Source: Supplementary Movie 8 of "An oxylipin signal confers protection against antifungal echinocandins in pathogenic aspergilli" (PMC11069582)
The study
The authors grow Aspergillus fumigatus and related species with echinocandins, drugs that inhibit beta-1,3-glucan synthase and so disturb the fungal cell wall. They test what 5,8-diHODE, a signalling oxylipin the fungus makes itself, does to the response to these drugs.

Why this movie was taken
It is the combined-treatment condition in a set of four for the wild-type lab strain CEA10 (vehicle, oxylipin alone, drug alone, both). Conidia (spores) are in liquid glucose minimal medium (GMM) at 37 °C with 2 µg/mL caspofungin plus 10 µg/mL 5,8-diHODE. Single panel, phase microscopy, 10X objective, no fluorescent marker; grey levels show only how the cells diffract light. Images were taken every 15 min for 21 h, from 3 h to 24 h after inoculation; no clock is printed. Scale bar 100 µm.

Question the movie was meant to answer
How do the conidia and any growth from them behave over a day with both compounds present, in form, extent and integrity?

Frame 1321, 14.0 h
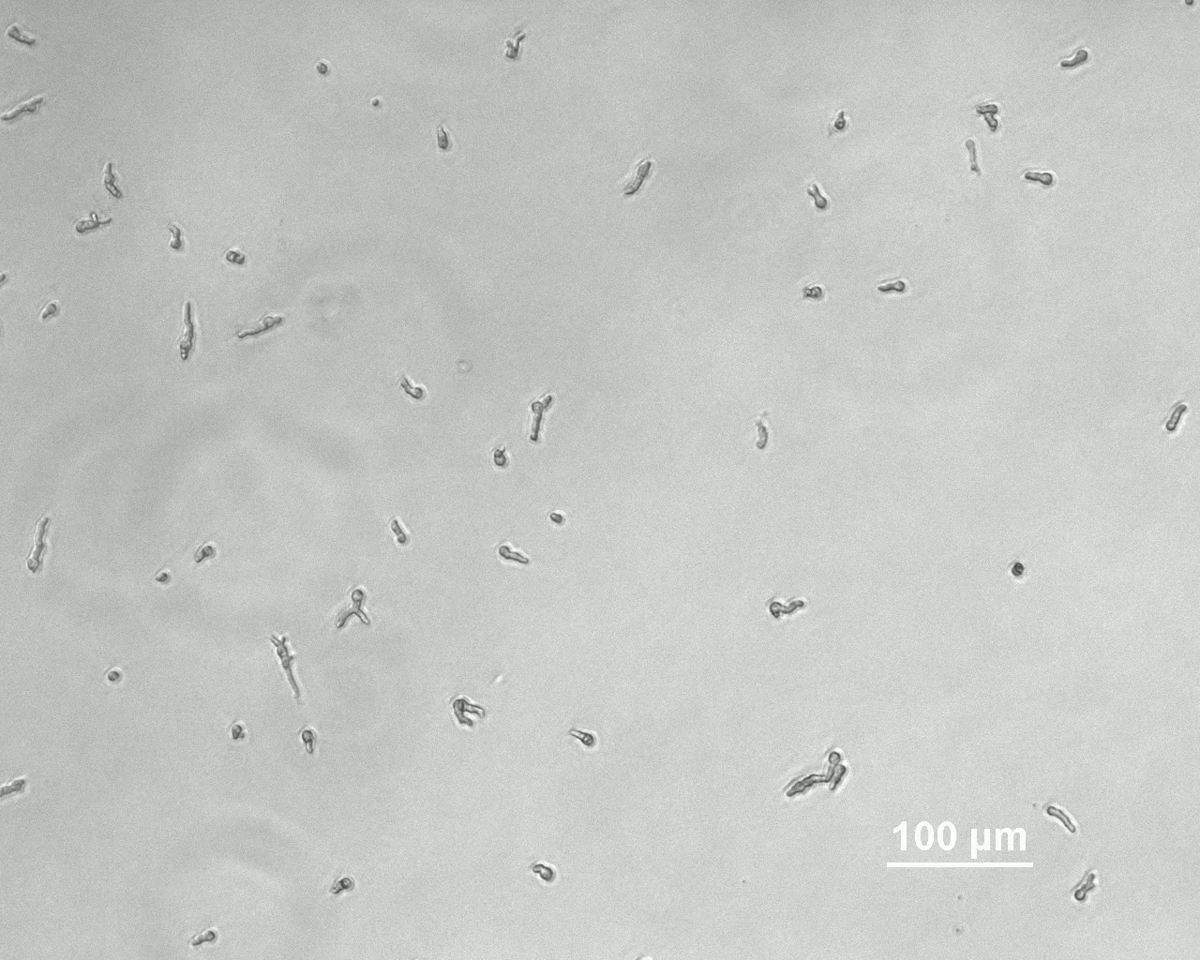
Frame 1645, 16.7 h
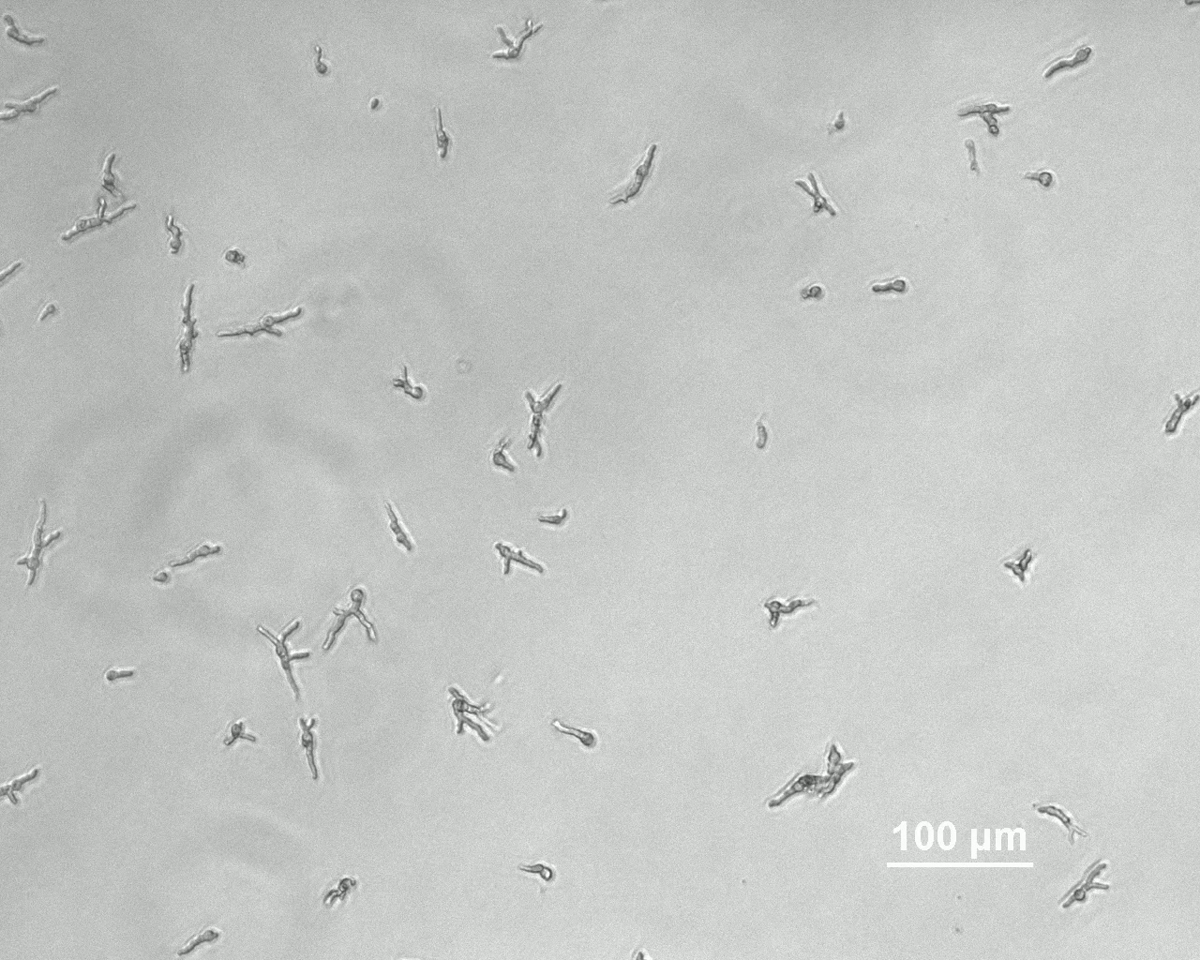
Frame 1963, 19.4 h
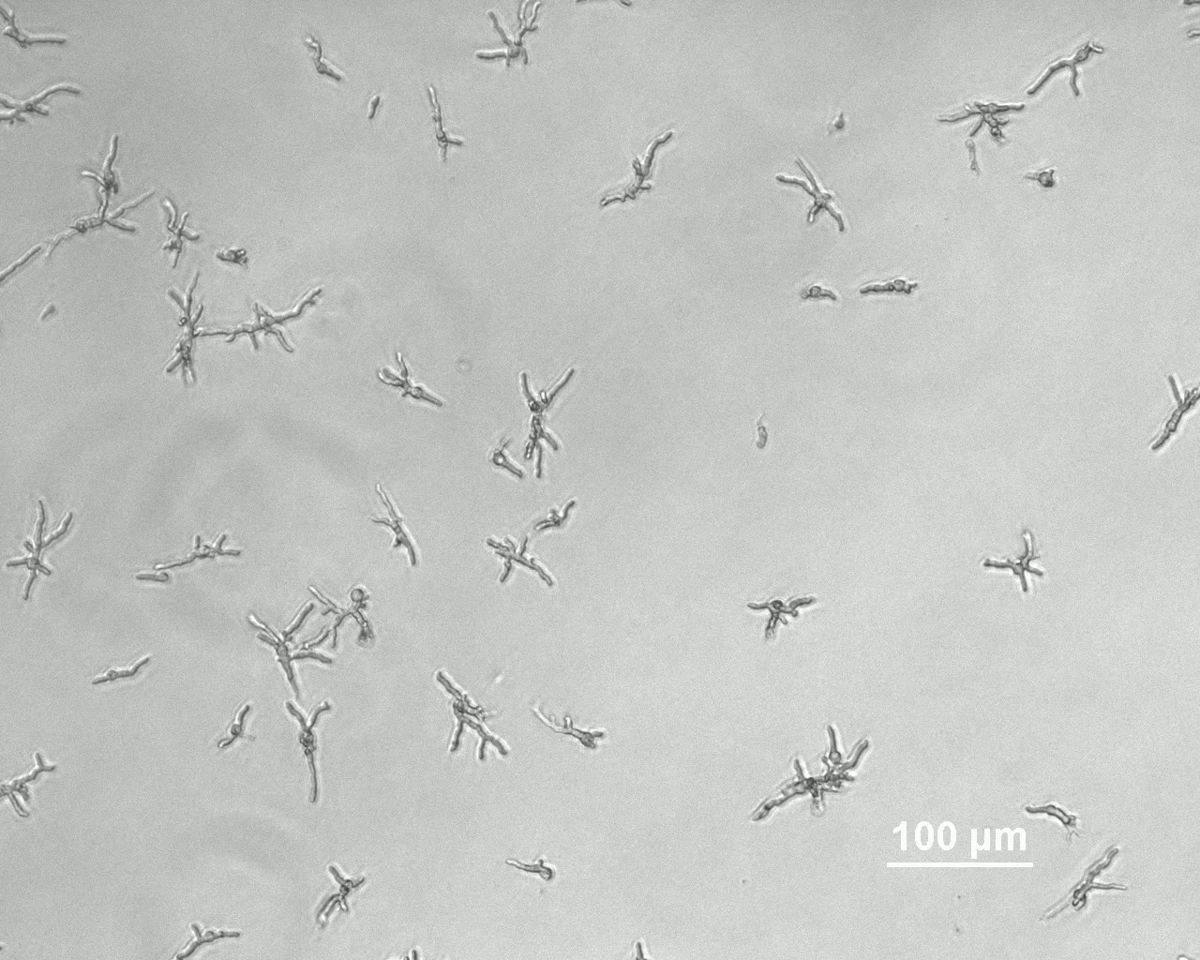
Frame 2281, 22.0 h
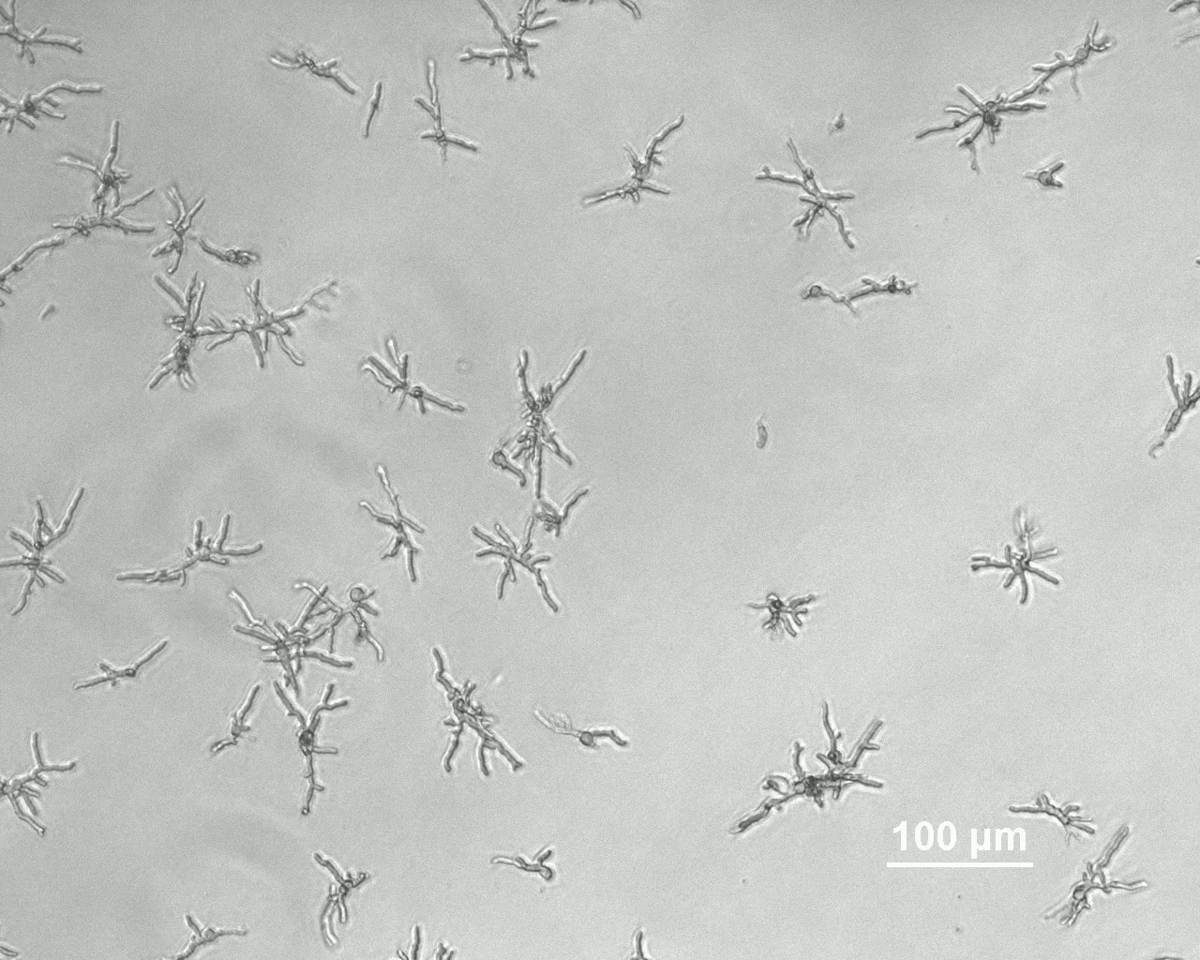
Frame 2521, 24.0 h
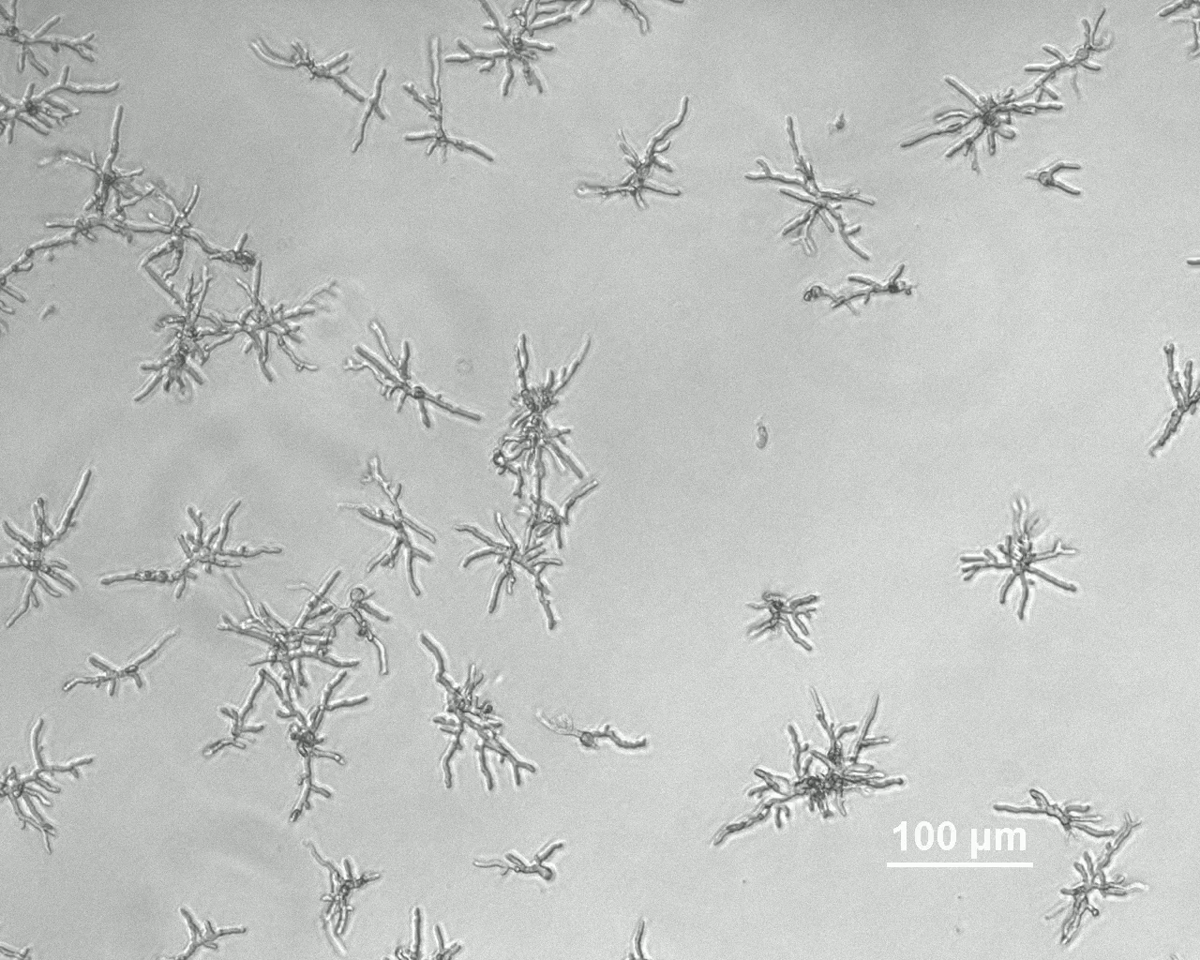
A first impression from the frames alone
A germling scored as wholly emptied at about 13.5 h may have come back to life. My notes treat the germlings that emptied whole by 14 h as dead. On the contact sheets, one short germling near the lower right border is a thin pale shell from about 13.8 h to about 17.4 h. At that same place the outline darkens from about 18 h, looks solid by about 21 h and carries branches by 24 h. The other early shell, near the upper right colony, stays pale. If this is the same cell, the whole-cell pallor did not mean death: a small living compartment, perhaps the spore body, survived for about 4 h and then regrew. This is separate from the single arms that refill within a living colony, and it would mean deaths are overcounted in all four conditions when phase pallor is the criterion. The contact sheets are small, so identity across the gap is the weak point. Ingrowth from a neighbour or a newly settled spore could look the same.

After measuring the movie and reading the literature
The "revived" germling had never emptied
Followed image by image, the fungal seedling thought to die and come back was alive and growing throughout; only its forked tip went pale, at about 16.5 h, and the rest kept growing, a behaviour already known for this drug.

The claim was that a short germling near the lower right border emptied entirely by about 13.8 h, stood as a pale shell until about 17.4 h and then returned to life. For that one cell, it did not happen. Two tests cannot be run here: no septum stain and no viability marker exist, so the cause of what follows is inferred.

Between 11.4 and 16.4 h the cell is a continuous, dark-walled germling that lengthens, forks at its tip and puts out a second tube at the spore pole. Its dark area rises at every half-hourly sample, from 159 to 514 pixels, and its body never steps down. The body is paler than other cells at 12-14 h, which probably made it look like a shell on a small contact sheet.

What did happen looks like tip lysis. Between adjacent images at about 16.5 h the forked tip alone goes pale, ending at a sharp dark boundary. From about 18.1 h new branches grow from that boundary beside the pale fork. Whole-cell darkness falls only 17%.

Two cells in the same movie that truly emptied fall 38% and 41% in one step, and 0 of 2 regrow. One later darkens because a neighbour's hypha reaches it. In the drug-alone movie 16 of 43 tracked objects drop at least 40%, and 0 of 16 show new outgrowth by 24 h; that allows a true rate up to about 17%. Against this measure, 4 of 45 objects in the vehicle movie also cross the threshold, and at least two of the 16 keep a dark spore end, so the judgement rests on the image sheets.

Spore-body survival does occur in other cells: one here, which lost its tube at about 14.3 h and had branches by about 20 h, and one in the drug-alone movie. Neither spore body was ever pale, and I did not count how common this is.

The source paper states the general event, tip-confined lysis with new tips behind plugged septa, and required complete cessation of growth to 24 h for scoring death, so a germling regrowing by 24 h would not be counted dead. Live imaging elsewhere reports the same branching and no growth from lysed germlings without septa; related work agrees. The revival is not real, the overcounting concern is not supported, and the underlying event is known.

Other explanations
(a) Whole-cell emptying and revival: against, no step in the body and growth at every sample; about 1%. (b) Focus: partly right, as the light interior may reflect focal plane or thickness; as the whole explanation of the tip paling about 5%, since the tip alone changes in one interval while the body stays sharp, and the largest image-to-image shift is 0.7 px (lateral only, focus was not measured). (c) Ingrowth or a newly settled spore: none seen at the onset of new growth at 18-20 h; about 1% here, but a neighbour does grow onto the upper-right shell. (d) Reader mixed up cells: the x 1040, y 185 germling loses its tube and regrows, but its spore body never paled and its position differs; about 5% as the source of the impression.

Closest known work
Nearest opened: PMC12884456 (passages read), live imaging of A. fumigatus under caspofungin: apical lysis, subapical branching, branching from septa outside the lysed compartment, intrahyphal and retrograde growth, 'resuscitative' refilling in 33 of 81 lysed tips, and no growth from lysed germlings lacking septa. Same: tip-confined lysis with branching behind it; wholly lysed germlings stay dead. Differs: hyphae in microfluidics, fluorescence, no oxylipin. Left as new: nothing for the claimed revival. Also passages read: PMC4576100, tip bursting, septum formation, intrahyphal growth; PMC3334906, lysed tips do not regrow, less damaged cells carry recovery; PMC8376064, septa protect subapical segments; PMC8809332, septa needed under cell-wall stress in A. nidulans. PMC5610538 not available, known only from its citation in a check.

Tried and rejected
Automated drop census, steps of at least 40%: 16 of 43 in Movie 7, 1 of 47 in Movie 8 (the x 760 cell just missed at 39%), but also 4 of 45 in vehicle Movie 5, at 14.9-17.9 h; I attribute these to moving, defocusing hyphae without checking each. So the threshold is not a lysis detector alone, and the Movie 7 outcome rests on visual sheets at 10 times. Not all 16 are wholly pale: at least two (x 518 y 583; x 818 y 847) keep a dark spore end without growing. A further 14 Movie 7 objects fell 25-40%; at least one of these (x 45 y 65) went on growing, as a partly emptied cell. One of the 16 (x 175 y 266) has a neighbour's hypha beside it late. Late darkening of the upper-right Movie 8 shell was rejected as revival. The Movie 4 crop gave no clean case.

